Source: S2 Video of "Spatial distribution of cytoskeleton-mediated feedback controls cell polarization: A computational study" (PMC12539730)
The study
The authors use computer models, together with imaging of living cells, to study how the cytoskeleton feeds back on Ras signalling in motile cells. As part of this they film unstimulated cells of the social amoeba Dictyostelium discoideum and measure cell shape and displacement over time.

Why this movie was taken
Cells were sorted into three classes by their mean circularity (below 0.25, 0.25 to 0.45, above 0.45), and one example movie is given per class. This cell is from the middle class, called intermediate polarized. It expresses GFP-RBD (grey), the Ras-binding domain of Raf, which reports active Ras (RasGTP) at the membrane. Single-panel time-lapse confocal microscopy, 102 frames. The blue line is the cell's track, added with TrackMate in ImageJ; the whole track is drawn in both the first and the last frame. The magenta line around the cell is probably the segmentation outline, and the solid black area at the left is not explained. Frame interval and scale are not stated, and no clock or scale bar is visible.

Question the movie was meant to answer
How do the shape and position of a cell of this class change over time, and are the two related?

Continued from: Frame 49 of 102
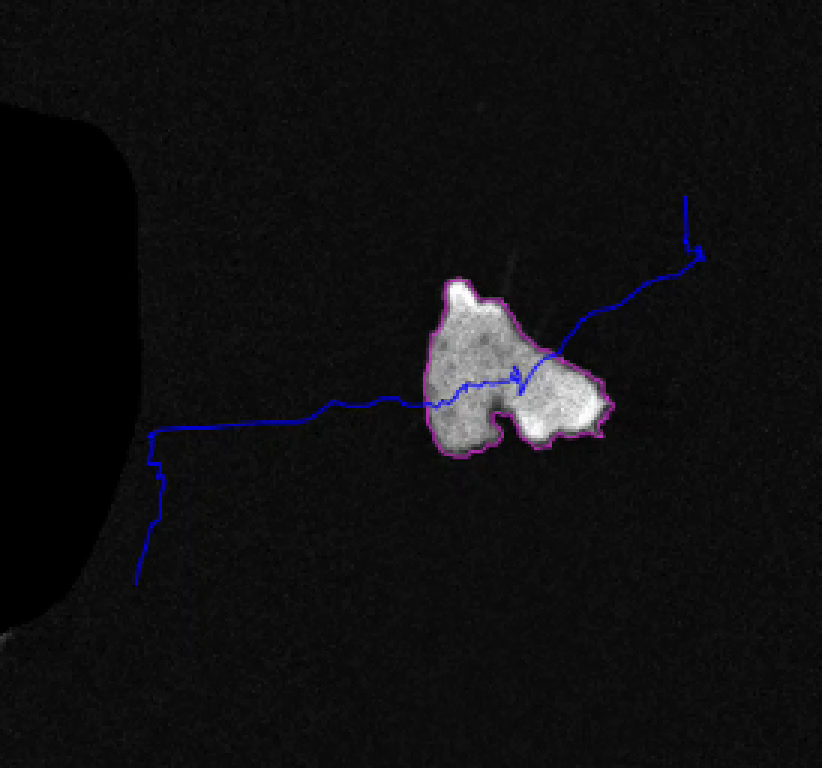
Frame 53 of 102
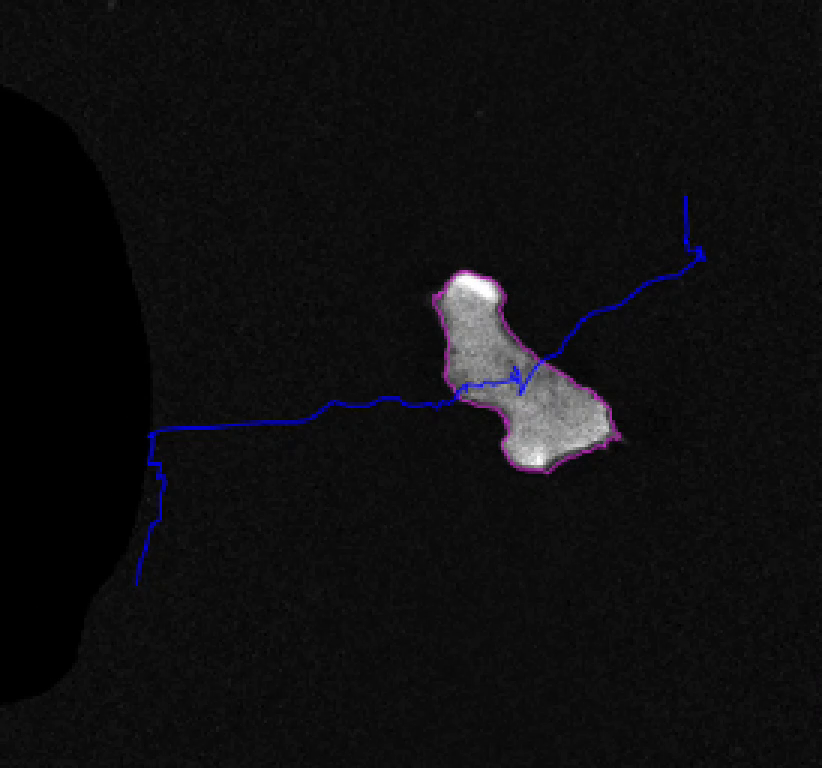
The cell gives up its lower lobe and becomes a bar with a Ras-active front at each end, still undecided about its direction. The lobe's stump shrinks gradually, then quickly, and the notch beside it opens out as the outer flank draws in, probably because myosin II contraction pushes cytoplasm toward both fronts. The tips themselves advance little, so drainage from the side reshapes the cell more than forward growth does.

At the far corner, GFP-RBD spreads from a point into a persistent band across a blunt, widened head, as expected if a RasGTP patch is sustaining actin assembly. A small side bud there brightens briefly, then shrinks. On the new lobe, the leading-edge patch fades and its spikes mostly disappear, while signal at the notch-side corner first spreads, then contracts to a spot. I was therefore premature in calling the cell committed to this lobe.

A reporter-poor spot in the waist darkens, then blurs away, consistent with contractile vacuole discharge or focus change. The track's next leg leaves between the fronts, so neither yet sets it.

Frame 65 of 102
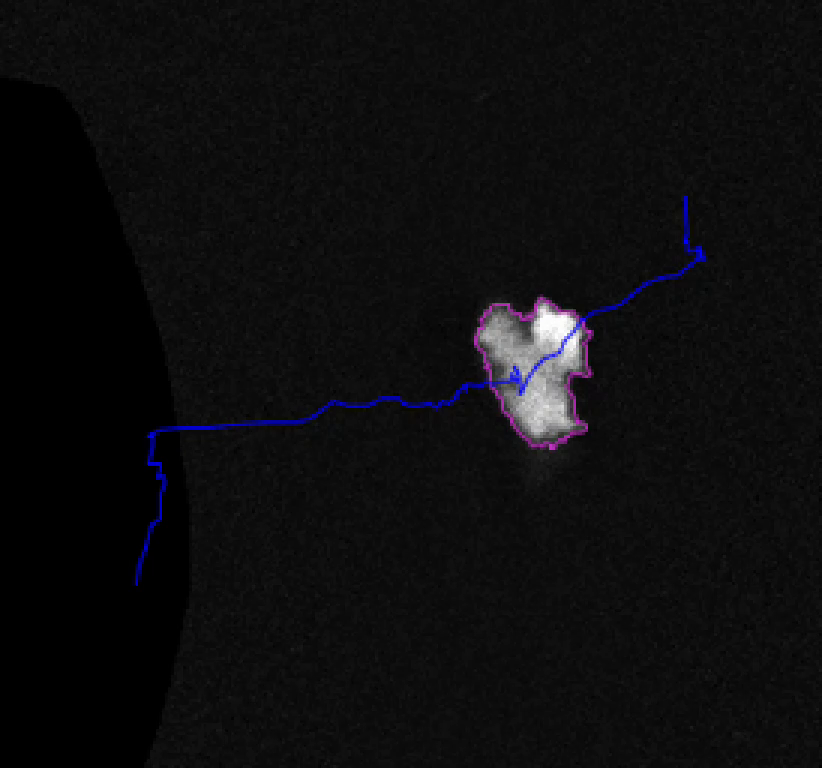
The cell abandons both fronts, contracts into a compact body, and then restarts from its flank. At the far corner, the head first lengthens a little while its GFP-RBD band rounds into a patch set back from the edge. The patch is gone by frame 58; the head then withers to a thin, dim tip and retracts over the next two or three frames, leaving a faint strand, probably a retraction fibre. The other end loses its bright spot, briefly shows a dim sheet and narrows. This order fits loss of RasGTP removing support for actin, so that myosin II contraction wins.

The in-focus area almost halves by frame 62 while the body brightens by only about a sixth, so about half of the in-plane signal disappears. Haze beyond the lower end shows that part of the cell lies out of focus; it has probably rounded up or partly lifted from the surface, as well as shortened.

Within two frames, the cell then pushes out a very bright, spiky lobe from its previously quiet flank, as expected if a new Ras patch fired there, while the old head widens again with little enrichment. A dim notch separates the two, so folded membrane may add signal.

The competition produced almost no net travel, but the new lobe lies along the track's next long leg and is the likeliest new front. Two reporter-poor spots vanish together during compaction, favouring a change of focus or thickness over contractile vacuole discharge.

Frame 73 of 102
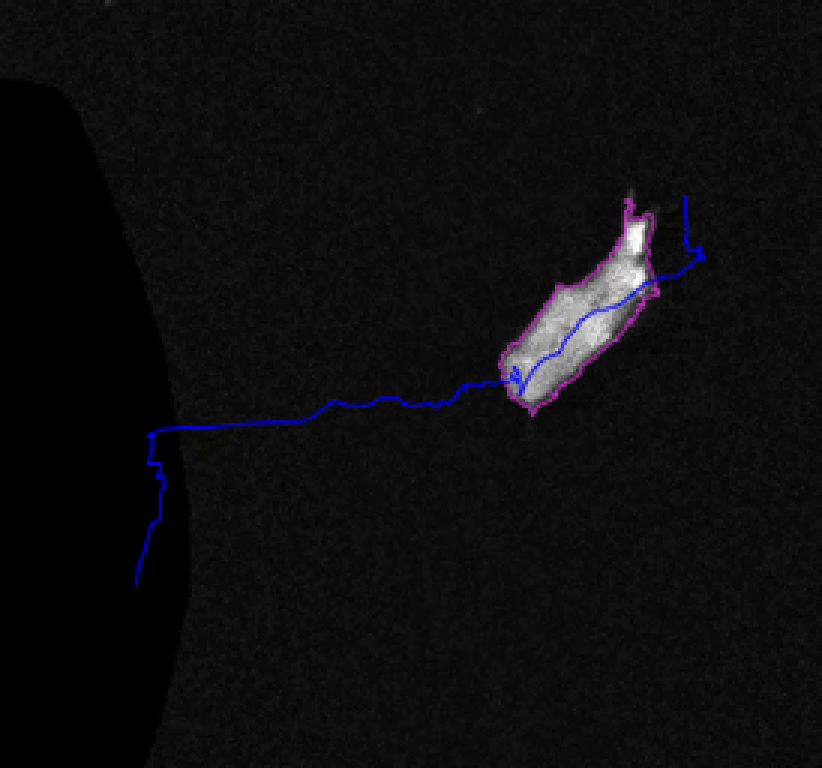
The cell repolarises around the flank lobe and starts the track's next long leg, turning a three-cornered body into an elongated one. The old head narrows to a point, then is absorbed into the flank within about three frames, while the rear rounds up and draws in more slowly than the front advances. Myosin II contraction probably supplies cytoplasm to the surviving front, and the faint strand behind the rear shortens, as a retraction fibre would.

Ras activity is renewed rather than continuous. GFP-RBD contracts from most of the lobe to its corner and nearly fades, yet the cell keeps lengthening; a spot then reappears near the tip. A narrow, forked pseudopod next shoots out with bright signal, while a second patch lights the shoulder beside it, nearer the track. These are probably two new RasGTP patches, although folding could brighten the narrow tip.

A reporter-free space at the rear flank enlarges, then disappears, consistent with contractile vacuole discharge or closure of the fold left by the retracting head.

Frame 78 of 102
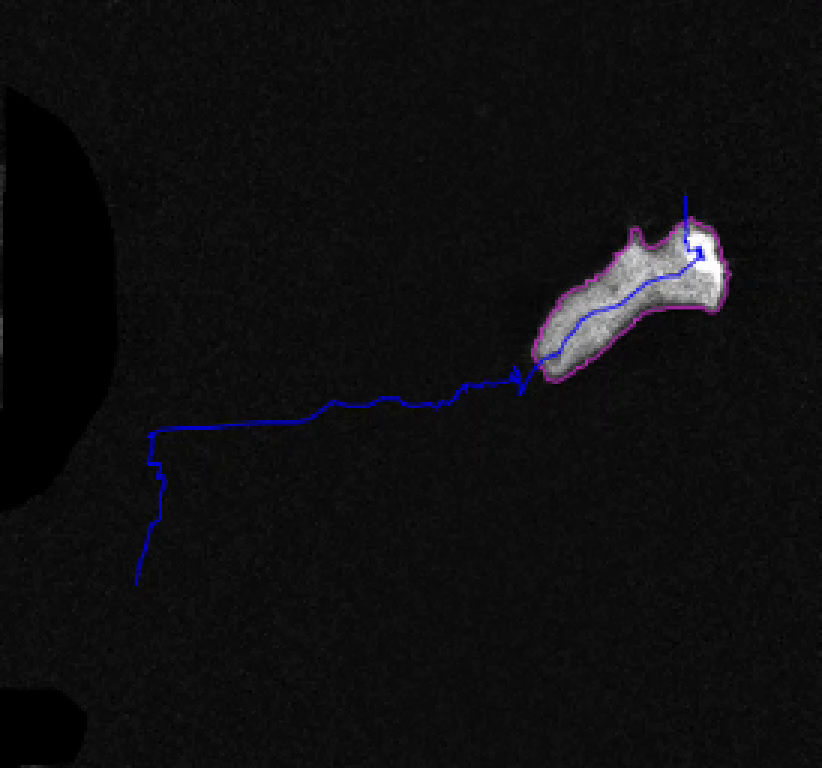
The cell hands its front from the narrow pseudopod to the shoulder and keeps travelling along the same leg. The forked pseudopod loses its GFP-RBD within one frame while still extended, then shrinks to a spike over the next four. Because signal falls before shape, RasGTP loss probably removed its actin support, and the folding I suggested there becomes less likely. The shoulder patch does the reverse: already bright, it pushes out a finger that lengthens, then broadens into the leading lobe. A winning Ras patch might suppress its neighbour by competing for regulators or raising membrane tension.

On the lobe, GFP-RBD spreads into a band across the widened front, then fades from one corner and concentrates on the side facing the track's final leg, perhaps foreshadowing that turn. The rear draws in meanwhile, briefly leaving a thin tail that soon disappears, as expected from myosin II contraction and release of adhesions. Front and rear both advance, so the elongated cell is truly translocating.

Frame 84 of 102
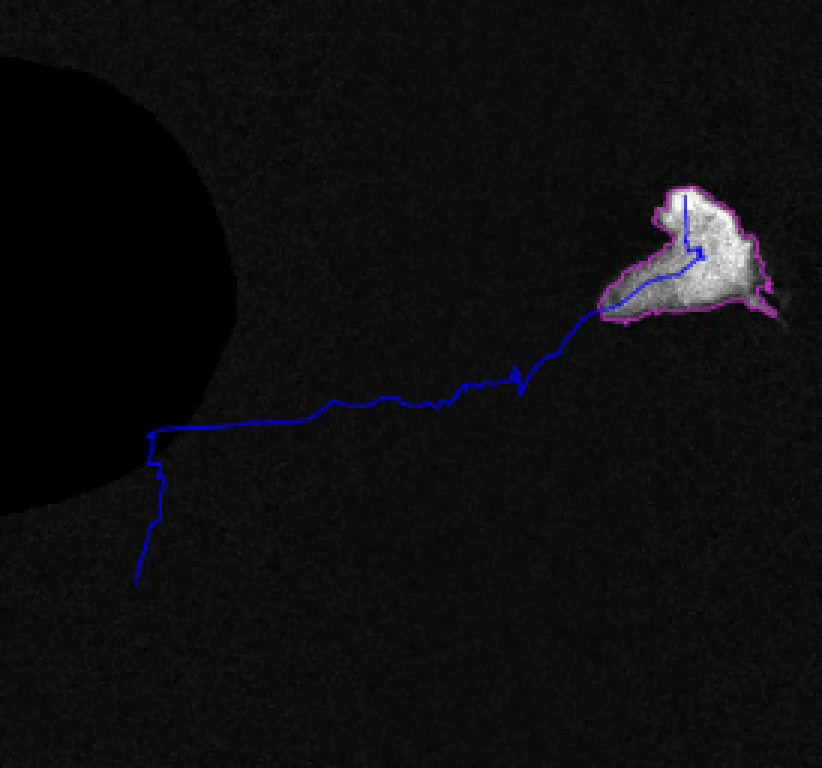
The cell's leading front loses its Ras patch and stalls, and a new front swings out almost sideways, starting the turn into the track's final leg. GFP-RBD contracts from the front's band to its upper corner, then to a spot set back from the edge, and nearly fades. Beyond it, the old front becomes a dim, ragged margin with little reporter, probably a thin sheet or one lifted out of focus. The in-focus area falls by about a quarter and the body dims, so part of the cell probably leaves the focal plane here too.

Signal then flares broadly beside the former spot, and within a frame the region bulges and grows into a large lobe. A new RasGTP patch driving actin is likely, though thicker cytoplasm probably adds brightness. The corner I thought foreshadowed the turn did mark the site, but its activity was rekindled rather than sustained.

The rear narrows, dims and moves forward throughout, consistent with myosin II contraction feeding the lobe, while the narrow pseudopod's spike is absorbed. Thin strands appear outside the stalled margin, beyond any ground where the cell was seen before, so they are probably filopodia or the edge of a thin sheet rather than retraction fibres; the outline includes them inconsistently, so measured circularity fluctuates.

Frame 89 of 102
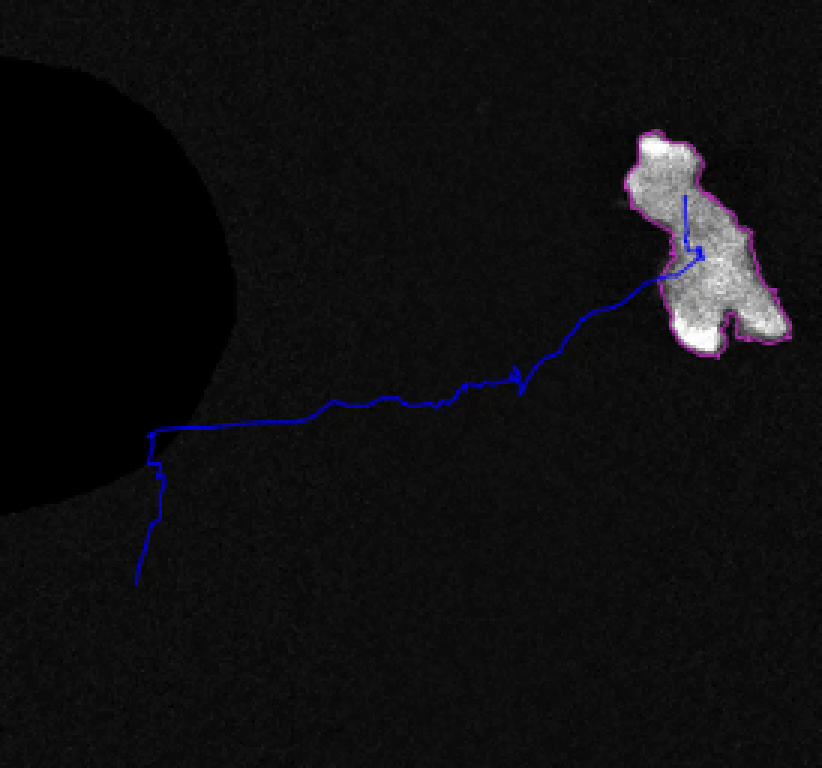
The cell fires new Ras patches opposite its new lobe, so the turn becomes another tug-of-war. At the stalled old front, a GFP-RBD spot appears and that corner swells to fill the place where the strands lay, so this front was stalled rather than finished. A second patch lights the neighbouring flank and pushes out a blunt lobe. The notch between them deepens as the corner prong dims and the flank lobe stays bright, suggesting that RasGTP now favours the latter.

The upper lobe keeps growing as its signal shifts from a broad side band to a small bud at the tip, pointing along the final leg. As all three protrusions extend, the in-focus footprint grows by about a third, so the cell is spreading back into the focal plane. The old rear meanwhile collapses into the flank, probably by myosin II contraction feeding both ends. The elongated body now lies across its former path, centred on the track's small knot: stretching in opposite directions changes shape greatly but moves the cell little.

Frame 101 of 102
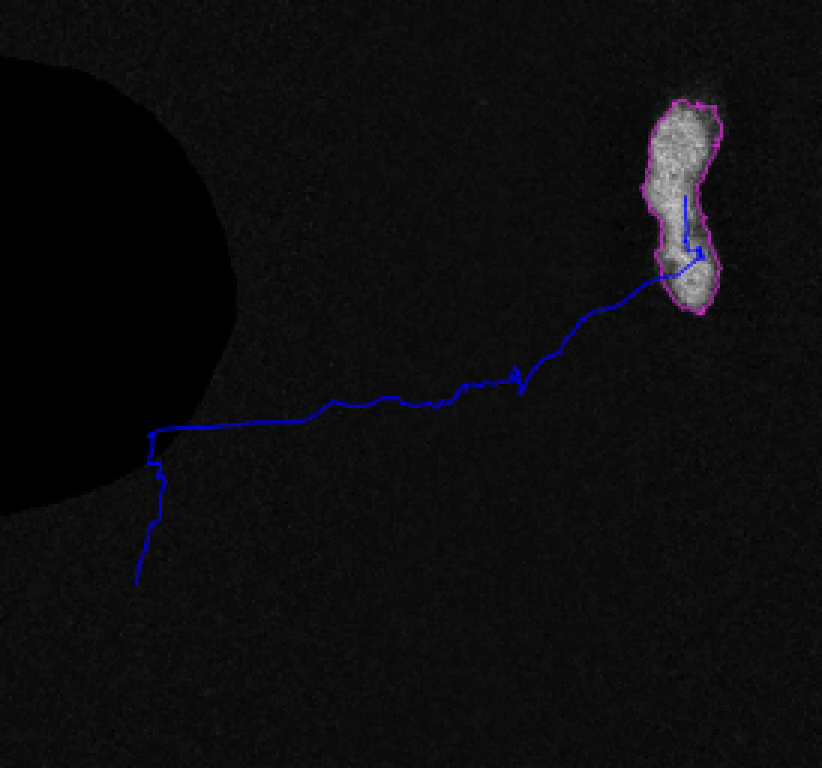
The cell ends its tug-of-war by losing Ras activity at the lower end, which turns from a front into the rear. The corner prong sharpens and is absorbed by frame 93. The flank lobe I thought was favoured beats that prong but then fails: its GFP-RBD band thins and is gone by frame 95. The lobe stays extended for several frames, then tapers, and shortens abruptly in the last two. This order fits RasGTP loss releasing the end to myosin II contraction and detachment.

On the upper lobe, GFP-RBD spreads across the tip, slides to one side, shrinks and disappears. A dim bulge replaces it, probably a thin sheet or open cup, and faint haze beyond it suggests part of the front lies out of focus.

The front advances a little early on and then hardly at all, so the rear's retraction mainly drives the final leg: most of the displacement falls in the last two frames, when the rear retracts. The in-focus area shrinks by over a third without the body brightening, so some of the cell has probably left the focal plane, and part of this displacement may be apparent. Elongation alone moved the cell little; displacement came once its two ends became unequal. Dark spots in the waist are probably vacuoles or the nucleus.

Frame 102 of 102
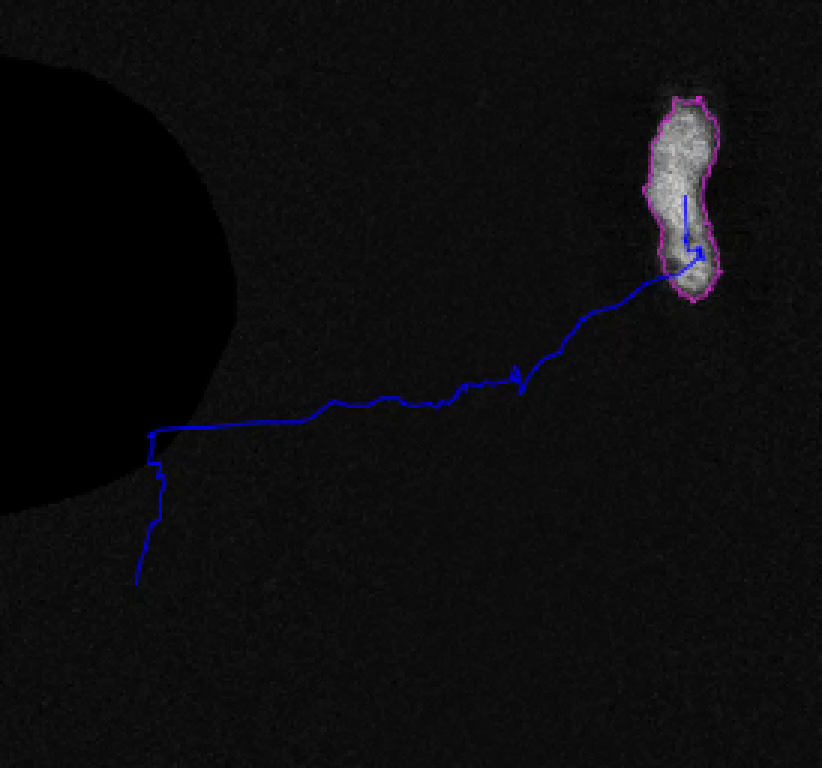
The cell ends the movie still pulling its rear toward the front, with no new Ras patch visible. The lower end shortens again and narrows while the front edge gains little, so retraction, probably by myosin II contraction and release of adhesions, still carries the final leg. The dim bulge beside the front now holds nearly as much reporter as the body. Cytoplasm has probably flowed into a thin sheet, which makes an open cup less likely, though a focus change could look similar. Haze beyond the front persists, so Ras activity outside the focal plane cannot be excluded. The reporter-poor spot in the waist remains.

Across the movie, shape and displacement are linked, but weakly. The cell tends to travel faster while its outline is less circular, whereas elongation alone does not predict speed: a long cell runs when one end leads and the other retracts, and stalls when both ends pull. Branched shapes likewise occur in steady travel and in stalls. One cell cannot show whether shape causes movement or whether both follow Ras and cytoskeletal activity.

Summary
This Dictyostelium cell moves without applied chemoattractant. Its own RasGTP patches, reported by GFP-RBD, probably drive actin-rich pseudopods, while myosin II probably retracts what loses support; neither actin nor myosin is labelled. From frames 1 to 14, several arms compete, and GFP-RBD shows no clear rim, yet the cell first travels steadily. By frame 23, one front wins with GFP-RBD at its tip, the opposing arm is absorbed, and the elongated cell translocates. Its front then splits into diverging lobes (frames 23–33), one of which loses its patch by frame 37. The cell slows as new patches fire and rivals compete (frames 37–53), then contracts before a flank lobe restarts it by frame 65. It elongates and travels again from frames 65 to 78, handing its front from one pseudopod to a neighbour. A sideways lobe (frame 84) begins another tug-of-war (frame 89), which ends when the lower end loses signal and retracts (frames 89–102). The frame interval is unstated, so speeds are per frame only. Bright fragments at the edge of the black area suggest that it masks neighbouring cells, whose influence cannot be excluded.

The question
Partly answered. Mean circularity measured from the outline is about 0.39, inside this class's range. The cell travels faster while its outline is less circular (rank correlation about −0.5), but both drift through the movie; with that drift removed the link weakens (about −0.3) and chance is not excluded. Elongation does not predict speed at all (about 0). A long cell with unequal ends covers about half a cell length in four frames (19–23), while a long cell with a front at each end or with both fronts failing barely moves (frames 53–59, 89–95). Branched shapes can still advance: about half a cell length in frames 1–9 and again in 24–33. Compaction accompanies only a tenth of a cell length in frames 53–65. Which end is active thus seems to matter more than outline. Shape change also shifts the cell's centre directly, thin processes enter the outline inconsistently, and one cell cannot establish causation or represent its class.

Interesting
1. Ras signal fades before protrusions retract (frames 55–60, 73–78 and 89–101, the last by several frames). RasGTP may maintain fronts, its loss permitting retraction. In other Dictyostelium work F-actin in turn enlarges and prolongs Ras patches (PMC7465517), so fading actin could also come first. Moderately sure of the order, less of the cause; co-image actin and myosin II, and switch Ras off locally with optogenetics.

2. New patches often appear beside fading ones, or at stalled fronts (frames 37–46, 78–84, 84–89). A local memory that makes recently active cortex more excitable has been proposed for this species (PMC3310873), perhaps through residual actin. Low to moderate confidence, because chance and out-of-focus activity remain possible; compare refiring positions with a random model, with and without latrunculin, which leaves Ras excitable (PMC6432713).

3. The in-focus footprint halves by frame 62, recovers, dips at 83, nearly doubles by 91 and almost halves again by 102. Brightness does not rise to compensate, and total signal recovers each time, so bleaching is not the cause. Regrowth accompanies new bright fronts, and haze marks parts out of focus, so the cell probably rounds up or lifts when fronts fail and respreads when they refire. Starved Dictyostelium also changes its distance from the surface periodically (PMC3547869). Moderate confidence in the cycle, low in its cause; image contact by TIRF with fast volumes.

4. Patches sometimes round into a spot set back from the edge before fading (frames 37–46, 53–58, 78–82). They may slide onto the upper or lower surface, or mark macropinocytic cups, which form around intense Ras patches (PMC5154761). Low confidence from one focal plane; use fast volumetric imaging with a membrane marker and fluorescent dextran.

